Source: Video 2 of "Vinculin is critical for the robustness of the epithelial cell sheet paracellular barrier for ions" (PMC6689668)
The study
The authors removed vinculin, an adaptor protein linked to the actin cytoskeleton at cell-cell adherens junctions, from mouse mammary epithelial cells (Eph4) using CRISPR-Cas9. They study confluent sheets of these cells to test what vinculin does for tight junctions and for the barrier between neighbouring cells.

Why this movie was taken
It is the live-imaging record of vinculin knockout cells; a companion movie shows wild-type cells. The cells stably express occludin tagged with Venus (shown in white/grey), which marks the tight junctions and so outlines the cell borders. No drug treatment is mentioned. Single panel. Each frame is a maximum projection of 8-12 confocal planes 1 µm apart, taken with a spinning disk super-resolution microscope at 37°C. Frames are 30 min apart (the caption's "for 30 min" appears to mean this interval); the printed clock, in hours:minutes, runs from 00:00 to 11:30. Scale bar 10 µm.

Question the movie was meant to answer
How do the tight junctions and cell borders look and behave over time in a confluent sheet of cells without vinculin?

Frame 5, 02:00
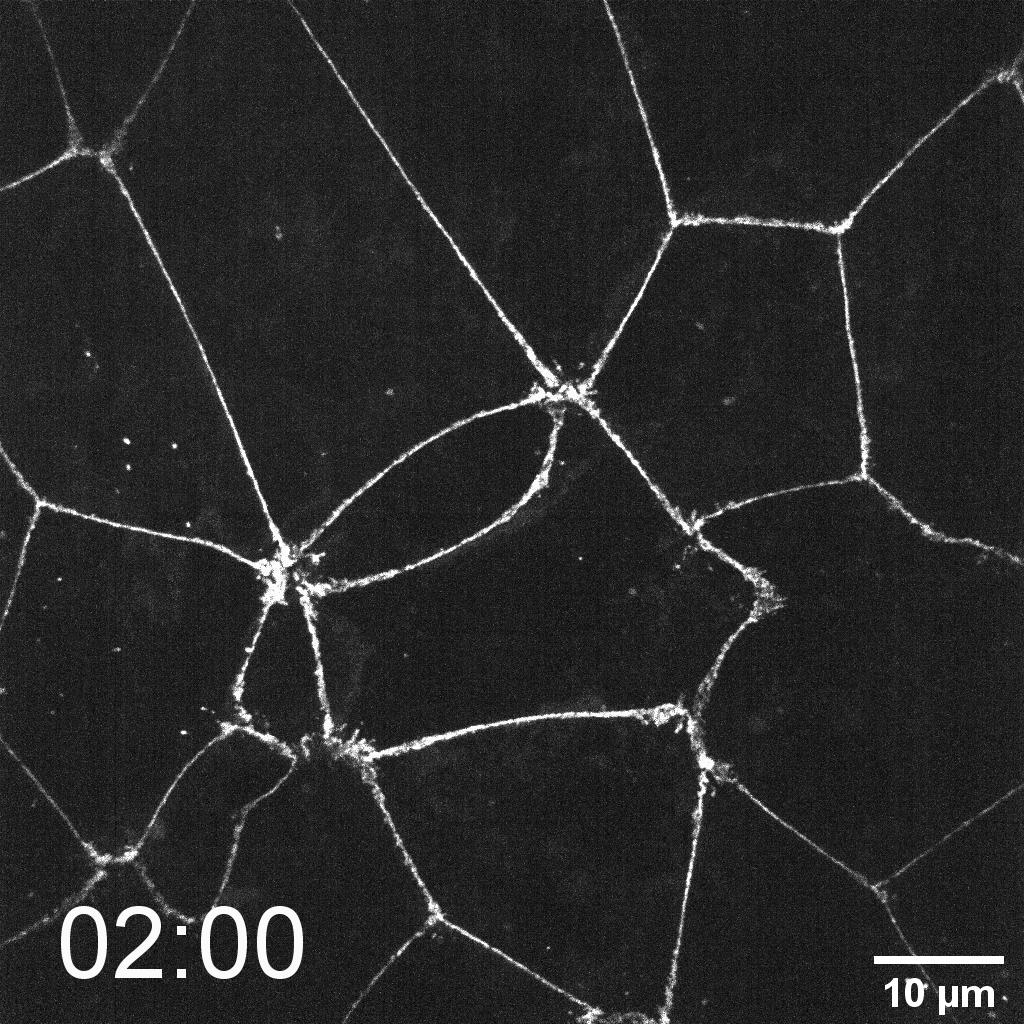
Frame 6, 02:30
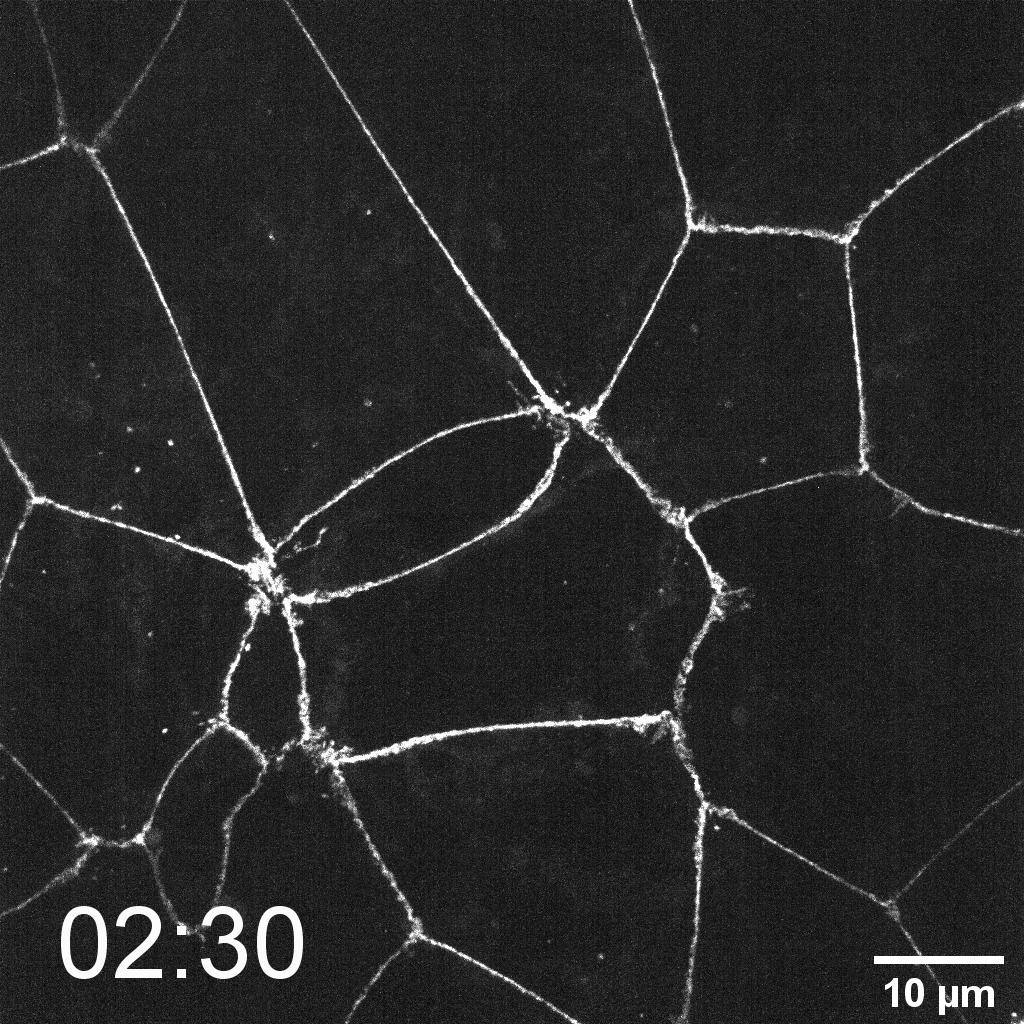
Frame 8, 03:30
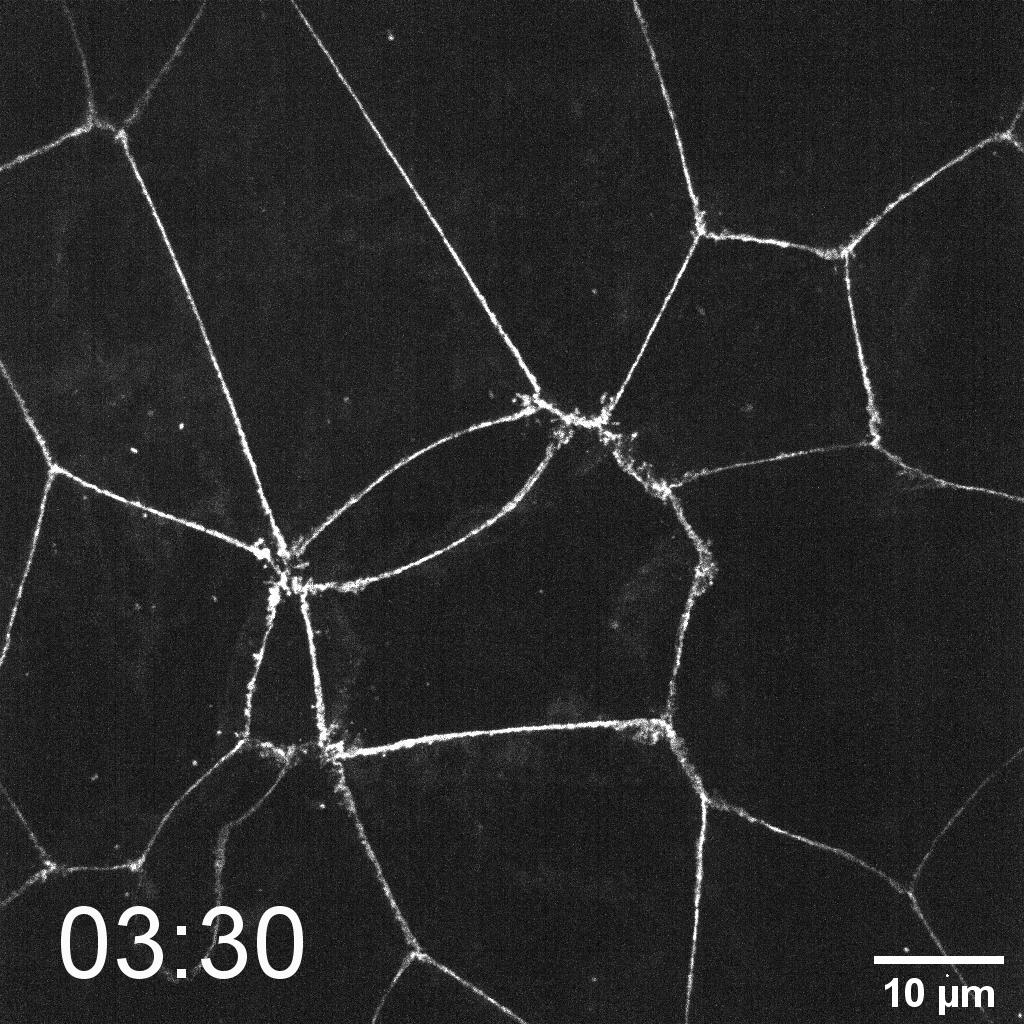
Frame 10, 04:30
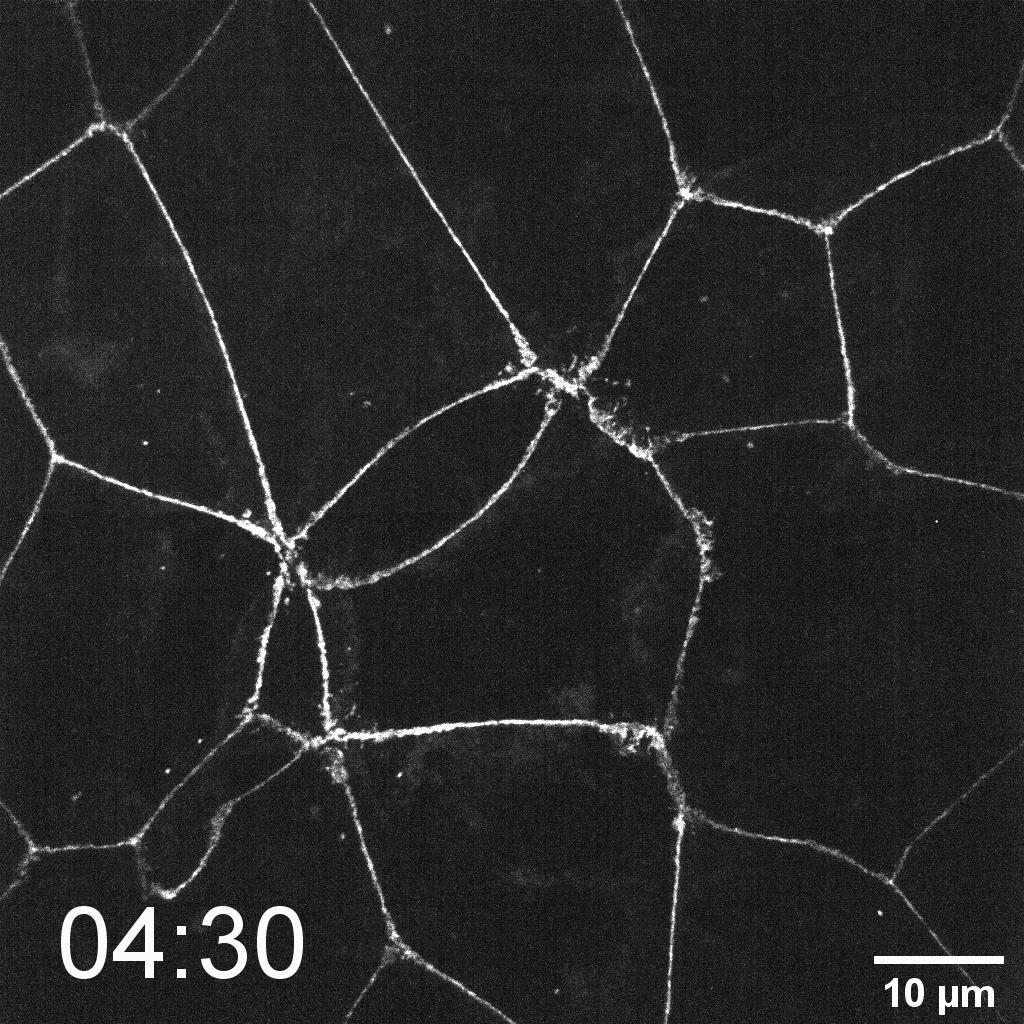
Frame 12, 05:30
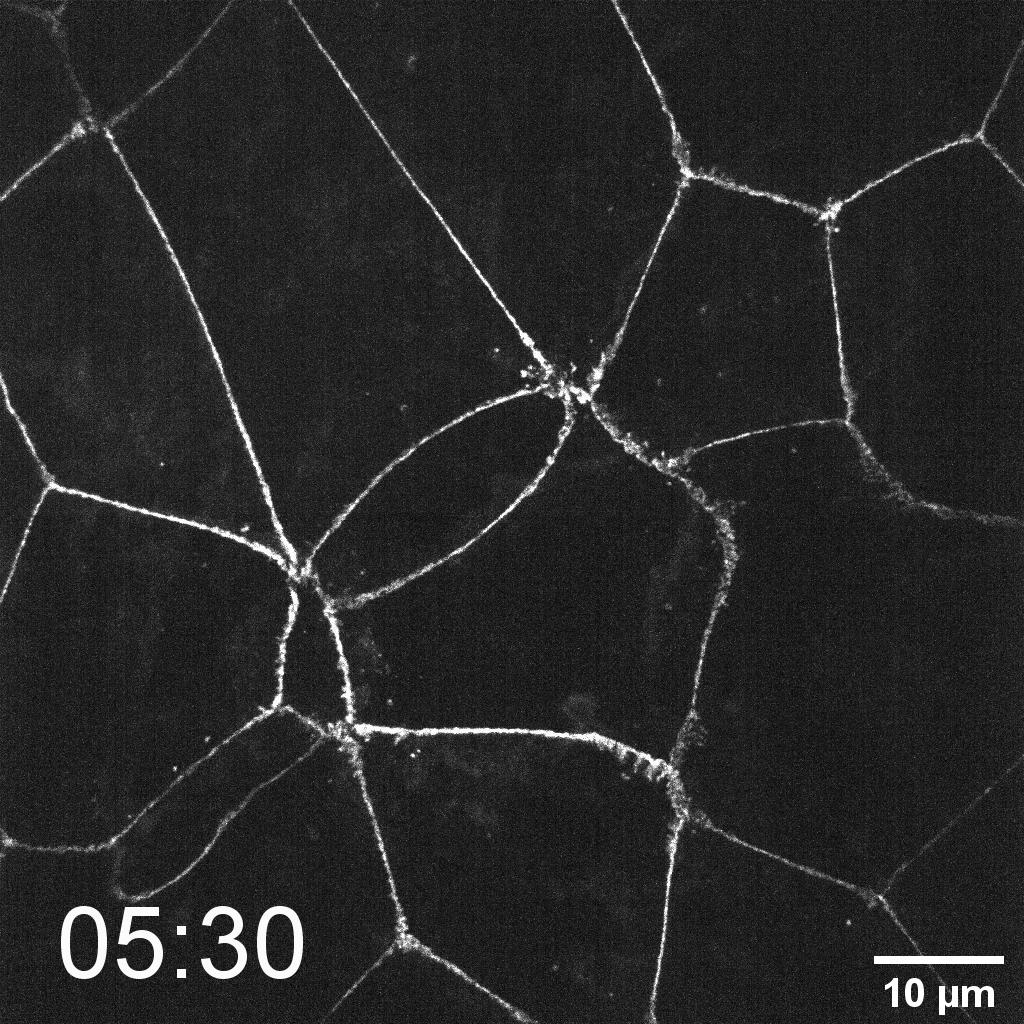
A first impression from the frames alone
Faint occludin bands lie a few µm from bright junctions and seem to stay while the apical borders move or shorten. Seen: dim, broad bands or patches run roughly parallel to bright borders but offset into the central cell. One lies along the far side (clearest 02:30-05:30), one beside the small cell's border. A small patch above the lower border persists about 04:30-08:00, and a longer wavy band lies there 09:00-11:30, while the bright border below it is short. The notes discuss only the ring around the small cell. Inference: these may be slanted lateral membranes holding a little occludin, so the offset would measure how far the apical junction has slid or contracted over a more stationary cell body. A wavy lateral band over a shortened apical border would mean the shortening is apical only.

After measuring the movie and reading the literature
Faint occludin bands lie beside bright cell borders
Faint bands of the junction protein occludin lie 2-5 µm from the bright cell borders, probably on sloping side walls of the cells; most partly follow the borders, normal cells have such bands too, and at one of three borders measured the border seems to have passed over fairly still faint signal along part of its length.

Cultured epithelial cells need not be upright prisms. If their side walls lean, a projected image shows the bright tight junction and, some microns away, fainter side membrane. The first reader proposed that faint occludin bands in a vinculin-knockout sheet are such walls, and that they stay while the junctions move.

What cannot be settled comes first. Proof that the bands are lateral membrane needs z-planes and a lateral marker, which this projected, single-channel movie lacks. The claim that they stay was tested and mostly came out against: at two of three borders measured, in one cell, the band largely follows its border (slopes 0.77 and 0.70; synthetic rigid bands 1.00, static ones 0.11 and 0.33).

The bands themselves are real. They appear at every named site, about 8-16 grey levels above background when averaged, and a dark gap separates the far band from its border. Offsets are about 2-5 µm and change with time, so coupling is loose rather than rigid.

The lower border is the interesting exception. It moved about 8 µm, and faint signal that lay below it in frames 6-16 is found above it, at almost the same place, in frames 19-24. A re-test separating the two sides found this clearly in 2 of 6 strips along the border. In the other strips it was patchy, weak or absent, and on the right the upper patch was already above the border and drifted with it. The brightness pattern before and after matches poorly (correlation 0.24). Two different structures is therefore slightly likelier than one crossed band. Shortening confined to the apical border is not shown.

The wild-type movie contains the same class of structure, more extensively: faint sheets continuous with junctions, with fingers, and a thin line beside a straight border. It is not a knockout trait. The paper's fixed images show E-cadherin sheets offset from ZO-1 in both genotypes, and faint non-junctional occludin stained without a tag. These support leaning or underlapping membrane, though intracellular occludin remains possible for the rounder patches.

All eight figures were opened; I found no discussion of the bands or their motion in the text searched. The nearest known account I opened is a review of overlapping, slouching lateral membranes that straighten; protrusions beneath neighbours under intact apical junctions are also described.

Verdict: a real but mostly ordinary feature of cell shape. What is left as new is one uncertain case of a junction crossing a still band, and a caution that projected border motion is apical motion.

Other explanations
1. Basal protrusions (cryptic lamellipodia) of a neighbour under the cell, about 45%, overlapping with the best explanation rather than exclusive: the fingered WT sheet looks like this. Against: KO bands lack clear fingers.
2. Two different structures at the lower border, one below it early and one above it late, about 55-60%: for, pattern correlation only 0.24, clean side change in 2 of 6 strips, and the right-hand upper patch was already above the border before the crossing; against, coincidence of y position within 2 µm at x 450-530.
3. Intracellular occludin or autofluorescence, about 18%: the small round patch above the lower border (frames 8-17) and the diffuse endogenous occludin clouds fit this; long bands parallel to borders fit less well.
4. Substrate debris or camera pattern, about 5%: stripes exist in the background, but far and small-cell bands move and the lower band changes shape.
5. Glare from bright borders, under 5%: a dark gap separates them.

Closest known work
Nearest opened: PMC5357043 (review, read in part): overlapping neighbours have slouching lateral membranes that straighten, with cryptic lamellipodia at the lower lateral membrane. Same geometry; passages read give no occludin bands or junction-to-band tracking.
PMC8784505 (opened in part): MDCK cryptic lamellipodia extend beneath neighbours while apical junctions are kept; collective migration, different cells and marker.
PMC6689668 (source, opened): same cells, E-cadherin sheets offset from ZO-1 in fixed images; no time course.
PMC10173786 (opened in part): dynamic actin protrusions at junctions of confluent MDCK; different marker.
PMC13244296 (opened in part): suggests apical and basal surfaces independently regulated in MDCK; about flatness.
PMC10092640 (opened in part): varied 3D architecture of cultured layers; no junction tracking.
PMC6063940 (abstract only): scutoids, static geometry.
Left as new: only the live record of a changing occludin band-to-border offset in Eph4 cells, and one possible side change.

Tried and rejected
Whole-field dim versus bright correlation: smaller dim shifts, but fixed camera pattern could hold the dim peak near zero; not used. Local template matching: unreliable along line-like borders; the far band shifted with the border in several steps, which counts against stationarity. First injection test left the native band in place and failed as a control. First small-cell tracker lost the border; redone. The restricted-window slope of 0.08 was re-tested: 0.47 unconstrained (partly a fringe artefact) and a clean side change in only 2 of 6 strips. Pattern match before and after crossing failed (0.24). WT sheet edge was noisy and moved with its border to a degree (slope 0.36-0.39; step slope 0.55-0.62). Small patch above the lower border drifted down with the border in frames 17-19. Threshold band length was uninformative.

